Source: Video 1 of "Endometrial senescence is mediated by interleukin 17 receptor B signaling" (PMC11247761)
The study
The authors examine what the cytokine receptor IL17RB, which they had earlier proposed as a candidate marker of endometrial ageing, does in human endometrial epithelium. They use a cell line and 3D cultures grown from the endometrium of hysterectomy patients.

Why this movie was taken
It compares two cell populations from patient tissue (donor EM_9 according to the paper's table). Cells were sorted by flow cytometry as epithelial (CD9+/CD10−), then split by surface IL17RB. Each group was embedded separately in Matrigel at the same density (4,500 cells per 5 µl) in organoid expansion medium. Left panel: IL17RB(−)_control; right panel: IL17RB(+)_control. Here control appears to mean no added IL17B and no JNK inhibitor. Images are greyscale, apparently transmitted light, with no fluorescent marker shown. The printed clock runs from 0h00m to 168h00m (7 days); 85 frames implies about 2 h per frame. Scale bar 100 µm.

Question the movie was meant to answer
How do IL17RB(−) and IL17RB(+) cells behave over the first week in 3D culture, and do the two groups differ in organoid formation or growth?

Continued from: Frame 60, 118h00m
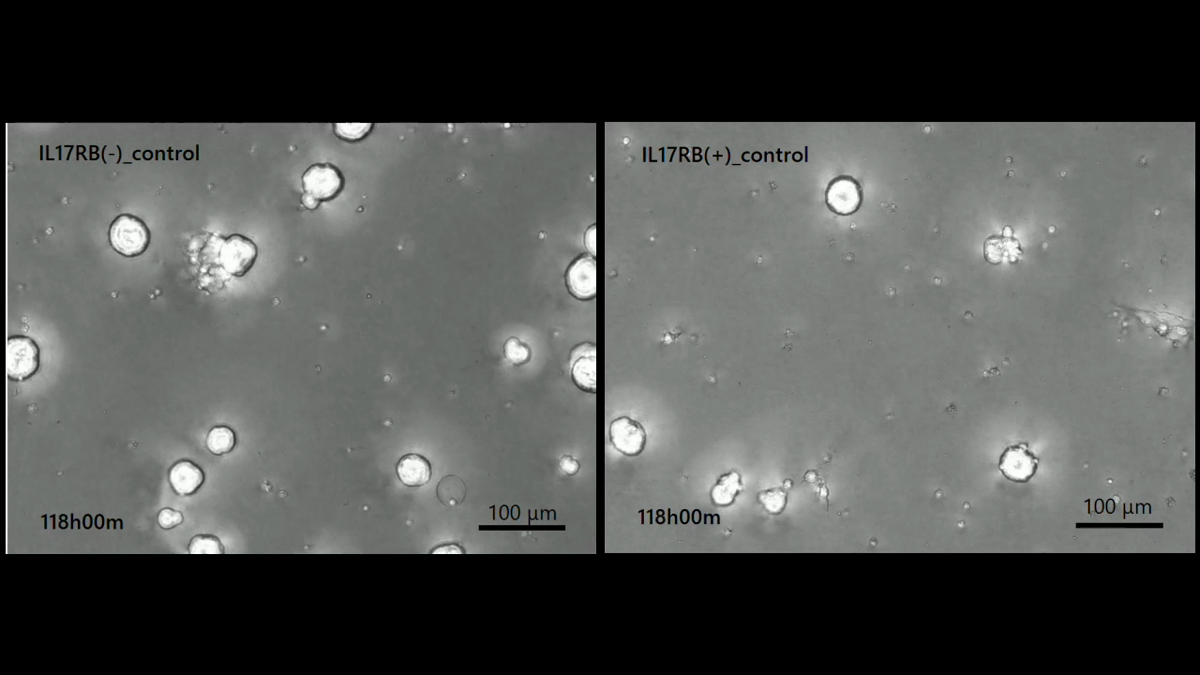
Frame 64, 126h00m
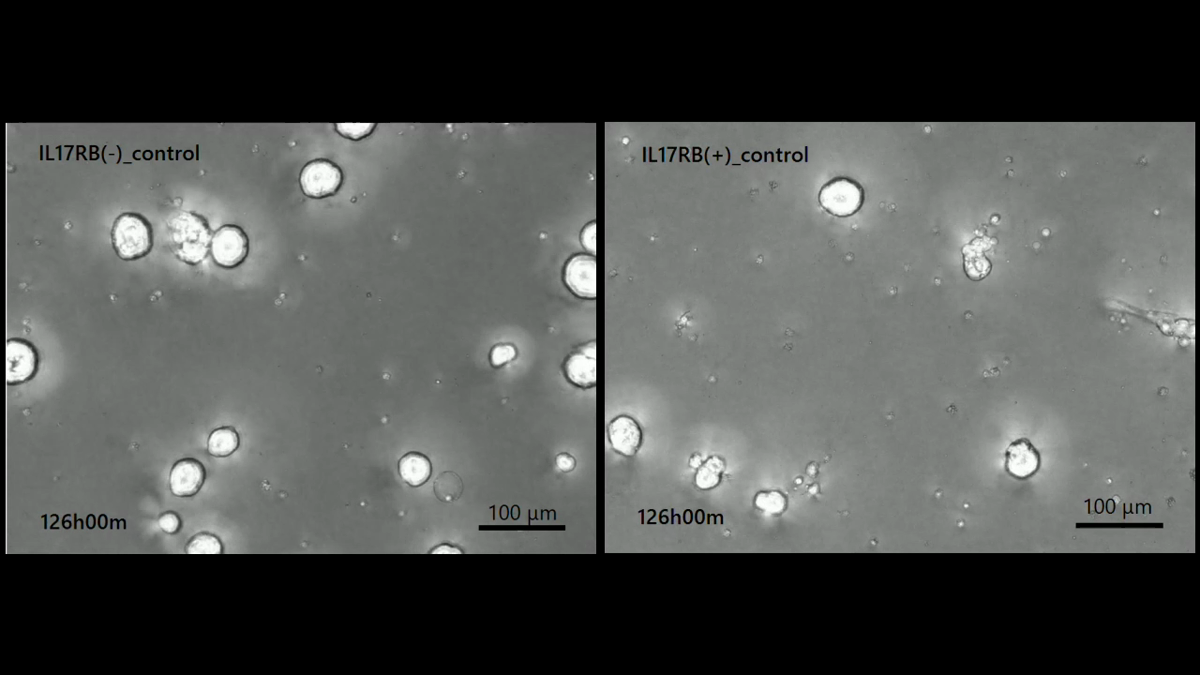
The merged IL17RB(−) cells pull themselves together. The fan beside the smooth colony draws into a joined, angular mass from 120 h, tapers to a point at 122–124 h and is a lumpy ovoid about 45 by 60 µm by 126 h. Coordinated regathering argues against blebbing death; renewed junctions and actomyosin contraction probably drive it. The smooth neighbour stays a sphere of about 45 µm and the contact narrows, so an intact colony can be touched for many hours without joining. Merging here went with loosening of both partners, which suggests that a closed outline, perhaps with its own basement membrane, keeps colonies apart.

Another IL17RB(−) colony loses its attached lobe by 122 h and rounds up, probably reabsorbing it. A small two-lobed body compacts, splits apart at 124 h and rejoins by 126 h.

In IL17RB(+), the upper knobbly cluster elongates and moves about 30 µm, the lower left one loosens again, and its partner smooths into a two-lobed body. The spread edge group keeps a long process, which thickens. The upper sphere enlarges modestly, to nearly 50 µm. Neither population shows a clear lumen.

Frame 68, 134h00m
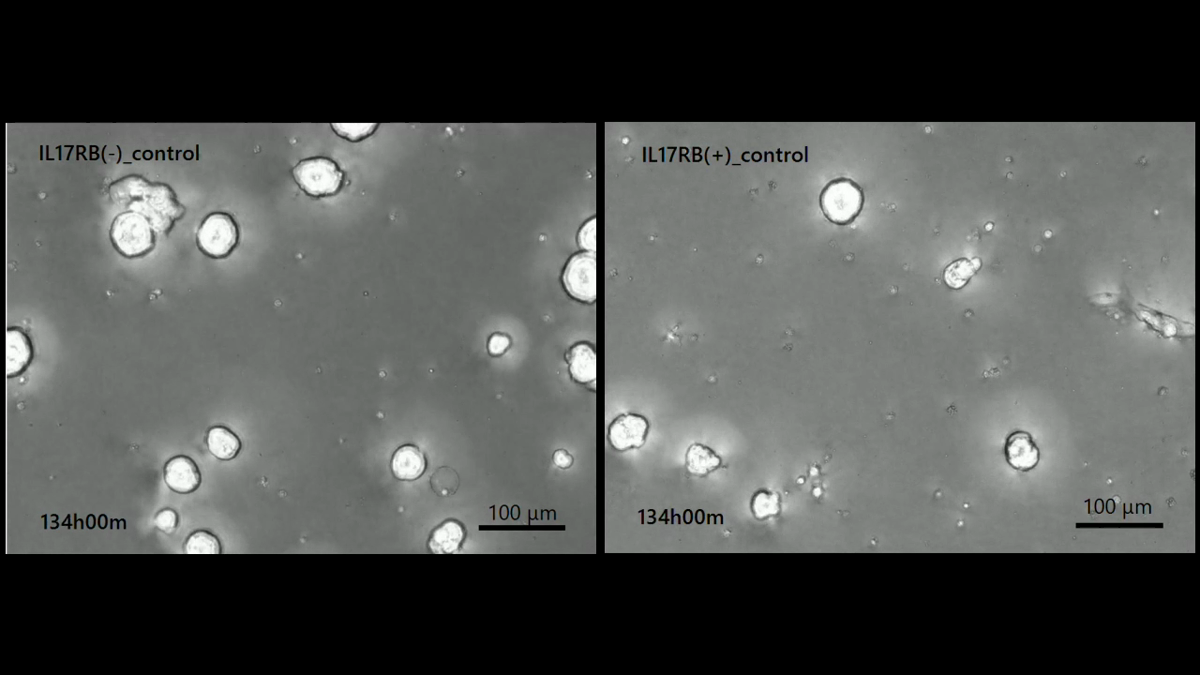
The regathered IL17RB(−) mass now leaves one neighbour for another, moving as a polarised collective. From 128 h it stretches toward the rounded colony on its other side, led by a tapered front, while its rear stays attached to the smooth colony. That link thins by 130 h and has parted by 132 h, just as the mass reaches the other colony, and by 134 h it lies along or over that colony's margin after roughly 60 µm of travel. Front traction on matrix probably outcompetes weak intercolony junctions. Both neighbours keep intact, smooth outlines, supporting the view that contact alone does not fuse colonies. The one left behind shifts about 15 µm in the same direction, perhaps first pulled along, then moving itself.

Another IL17RB(−) colony becomes angular and elongated, and one at the field edge becomes lobed.

In IL17RB(+), the upper cluster compacts into an ovoid from 128 h, and the lower left one loosens until 130 h, then tightens. The edge group's long process looks interrupted by 134 h. The upper sphere holds near 50 µm. No clear lumen appears in either population.

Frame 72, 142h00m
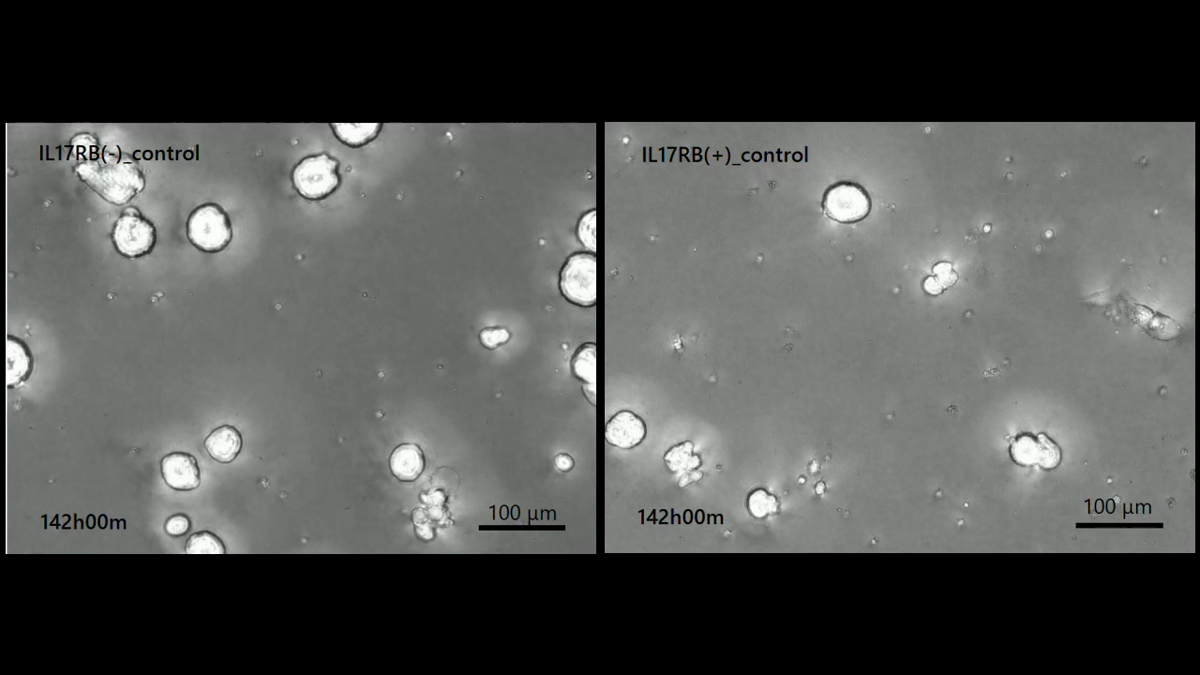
The migrating IL17RB(−) mass treats the second colony as another temporary contact. It lies against that colony's margin until 136 h, narrows to a small junction at 138 h and parts by 140 h, having moved about 50 µm by 142 h. The rounded colony stays in place and intact, again showing that contact need not produce fusion. The small lobe it pushes toward the departing mass could be its own cells or cells left behind. The earlier neighbour drifts another 13 µm or so without any visible link, favouring its own migration over being towed.

Loosening recurs in both populations. One IL17RB(−) colony unravels from 138 h into rounded cells that extend toward the balloon's remnant, while the angular one rounds to about 50 µm. In IL17RB(+), one colony bulges into two broad lobes from 140 h, probably through division and rearrangement; the upper cluster compacts, then becomes two-lobed, and the lower left one loosens. Neither population shows a clear lumen.

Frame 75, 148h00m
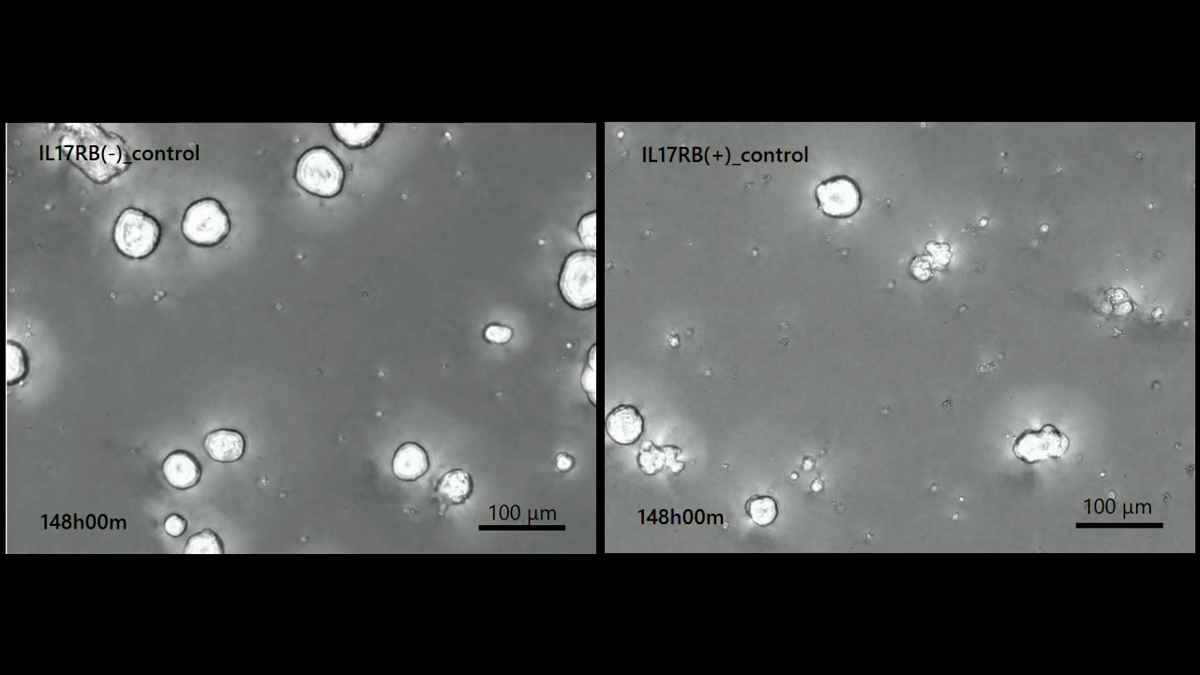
The IL17RB(−) colony that had come apart beside the balloon's remnant rebuilds itself within about 6 h. Its loose rounded cells form a dense, granular mass by 144 h and a nearly smooth sphere of about 38 µm by 148 h, with a small tail trailing behind. It also travels roughly 40 µm onto the remnant's site, where the outline is lost by 146 h, perhaps displaced or simply hidden. So the unravelling was not terminal; renewed junctions and actomyosin tension probably drive the recovery.

The rounded IL17RB(−) colony takes in its lobe by 144–146 h, while the migrating mass moves on toward the field edge. Another IL17RB(−) colony smooths to nearly 60 µm.

In IL17RB(+), the flattened edge group retracts into a small cluster of rounded cells by 148 h. Two other clusters loosen, the lower left one most, but its two-lobed partner rounds into a sphere of about 37 µm. Cohesion is thus recovering more consistently in IL17RB(−) here, though these are few colonies. Neither population shows a clear lumen.

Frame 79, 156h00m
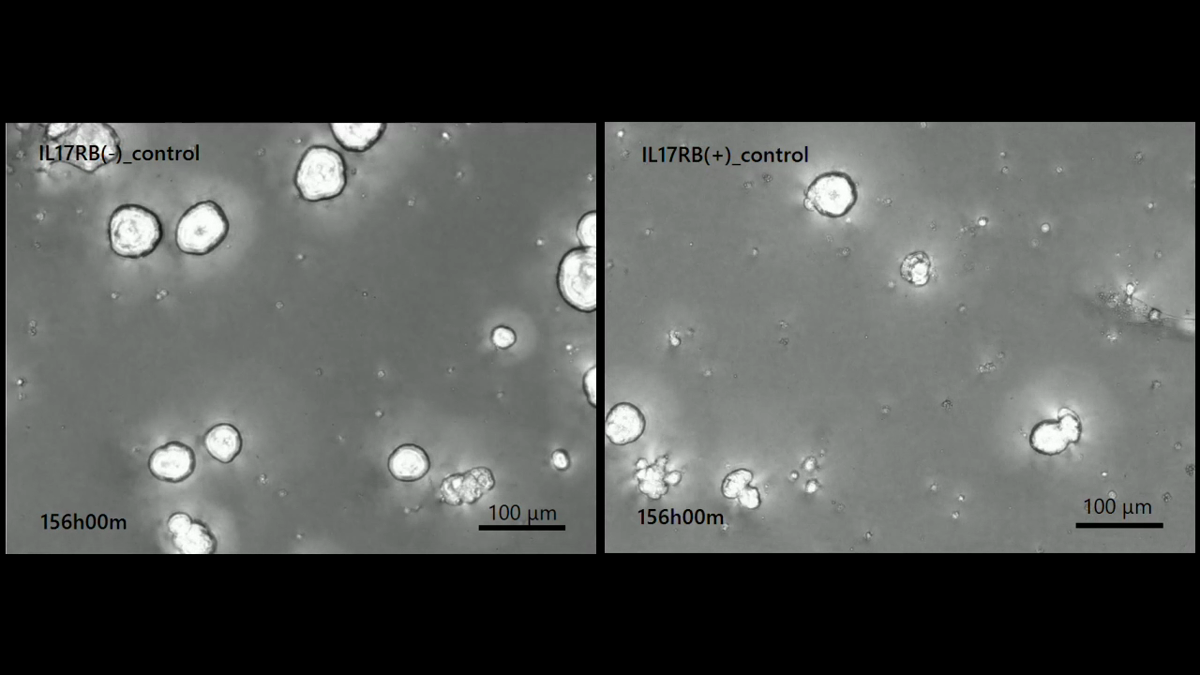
Recovered cohesion again proves temporary, now in both populations. The rebuilt IL17RB(−) colony loosens from 150 h against its smooth neighbour, compacts at 154 h, then stretches into a granular mass about 60 µm long by 156 h. This weakens my earlier suggestion that cohesion recovers more consistently in IL17RB(−). Its junctions probably cannot hold against contraction and migration, though partial cell death is possible. A small IL17RB(−) body meets the bottom-edge colony by 152 h and stays attached. The long-travelling mass slows at the field edge, partly cut off, and begins to flatten there.

In IL17RB(+), the two-lobed upper cluster compacts from 150 h. The large upper sphere, smooth until now, pushes out a rounded lobe at 154 h and mostly draws it back by 156 h. The large elongated colony shortens while one end does the same. The recently rounded lower sphere buds and shifts about 30 µm, its ragged neighbour stays loose, and the edge cells flatten again from 150 h.

IL17RB(−) keeps more large, cohesive colonies in view; neither population shows a clear lumen.

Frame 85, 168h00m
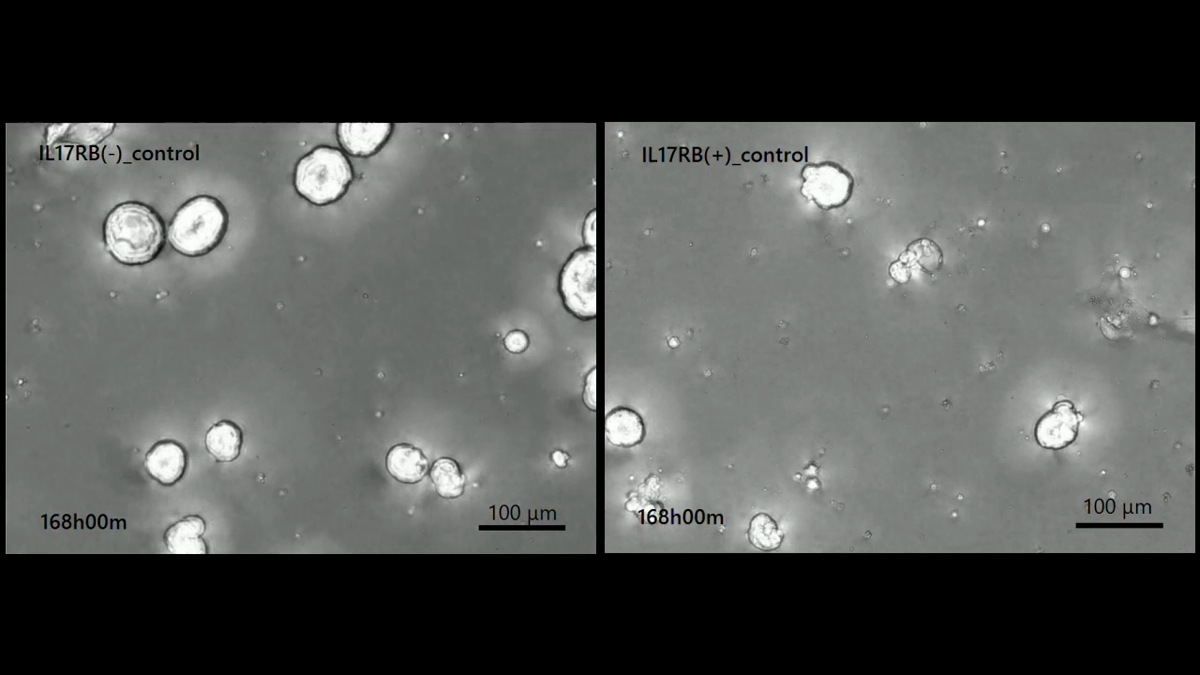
By day seven both populations have formed multicellular colonies, but in view the IL17RB(−) cells sustain growth and cohesion better. The two neighbouring upper IL17RB(−) colonies enlarge to about 70 µm until their edges meet, and one cut by the field edge spans about 80 µm, probably through continued division under firm junctions. The rounder one gains a smoother, paler centre with a curved inner contour over the last hours, possibly an early cavity, but ring-like refraction leaves that unproven. The granular IL17RB(−) mass compacts by 158 h, trails small cells, then returns against its smooth neighbour, so it was not simply dying.

IL17RB(+) colonies remain less stable. The lower budding body rounds at 158 h, unravels from 160 h and regathers by 164–168 h. The lower left one stays loose, and both large colonies still carry lobes at 168 h. The upper cluster reopens, and one part swells from 164 h into a clear, thin-walled vesicle about 40 µm across, with cells along its wall. This could be a fluid-filled cyst, and so a lumen, or a dying, swelling cell like the earlier IL17RB(−) balloon.

Carrying IL17RB therefore does not prevent colony formation. The difference may reflect an existing cell state or endogenous ligand signalling, and one field cannot establish efficiency.

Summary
Endometrial epithelium regrows from surviving gland cells. Here, sorted cells in Matrigel must survive, divide and rebuild junctions, with the matrix standing in for basement membrane. At 0 h both populations are mostly rounded single cells. Over the first day some IL17RB(+) cells extend processes and the first probable divisions appear; by 44 h subsets of both populations are forming small colonies. By 72 h compact colonies stand out among many bodies still at single-cell size.

From about 76 h, several colonies loosen, migrate and re-compact. One IL17RB(−) cluster, already migrating on day three, reaches the largest colony at 112 h. The two appear to merge, regather by 126 h beside an intact neighbour, then leave it and pass another by 142 h. An IL17RB(+) edge group spreads from 104 h and alternates between flat and rounded states. Junctional cohesion probably competes with traction on the matrix. By 168 h the largest IL17RB(−) colonies reach 70–80 µm, while several IL17RB(+) colonies remain lobed or loose. Most colonies stay solid in appearance; one IL17RB(+) cluster shows a clear vesicle at 166–168 h, and one IL17RB(−) colony a possible cavity.

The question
The movie answers this partly. Both populations make multicellular colonies, so surface IL17RB at sorting is neither required for growth nor a block to it. In view, IL17RB(−) does better: from broadly similar starting fields (0 h), it has roughly twice as many sizeable bodies by 44–72 h, and at 168 h about a dozen, counting those cut by the edge, against about five fairly cohesive IL17RB(+) colonies. Its largest colonies are also bigger, 70–80 versus about 55 µm. Loosening occurs in both, as 112 h and 142 h show. In the paper's companion movies, IL17RB(−) fields given IL17B, the JNK inhibitor or both also end with more sizeable colonies than their IL17RB(+) counterparts, but they began with more cells in view. One control field per group from one donor, with colonies crossing its edges, cannot establish efficiency or show that IL17RB causes the difference.

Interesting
1. Loosened colonies seem to merge, while intact spheres do not. The travelling IL17RB(−) cluster and the opened largest colony probably join at 112–126 h, yet the joined mass touches two smooth colonies and leaves both intact by 140 h. Basement membrane or outward-facing basal surfaces may prevent joining. I am fairly sure of the separations, less sure of the merging, since depth is hidden. In chicken intestinal organoids, migrating organoids fuse in Matrigel unless ROCK is inhibited (PMC6514079). Mix differently labelled colonies, image in 3D, stain laminin and E-cadherin, and inhibit ROCK.

2. Colonies unravel and rebuild within hours, in both populations. This could be a reversible, repair-like partial EMT, or stromal carry-over in the flattened edge group. Recovery is clear; the mechanism is a guess. Use live E-cadherin and death reporters, stain vimentin and CD10, and inhibit ROCK or Rac.

3. Fate seems decided early. Many cells stay small for seven days, and most large day-seven colonies appear to descend from bodies already enlarged by 72 h. Pre-existing progenitor state or early survival could explain this. Confidence is moderate, since tracking has gaps. Track labelled single cells with a caspase reporter, and restain IL17RB over time to see whether sorted identity persists.

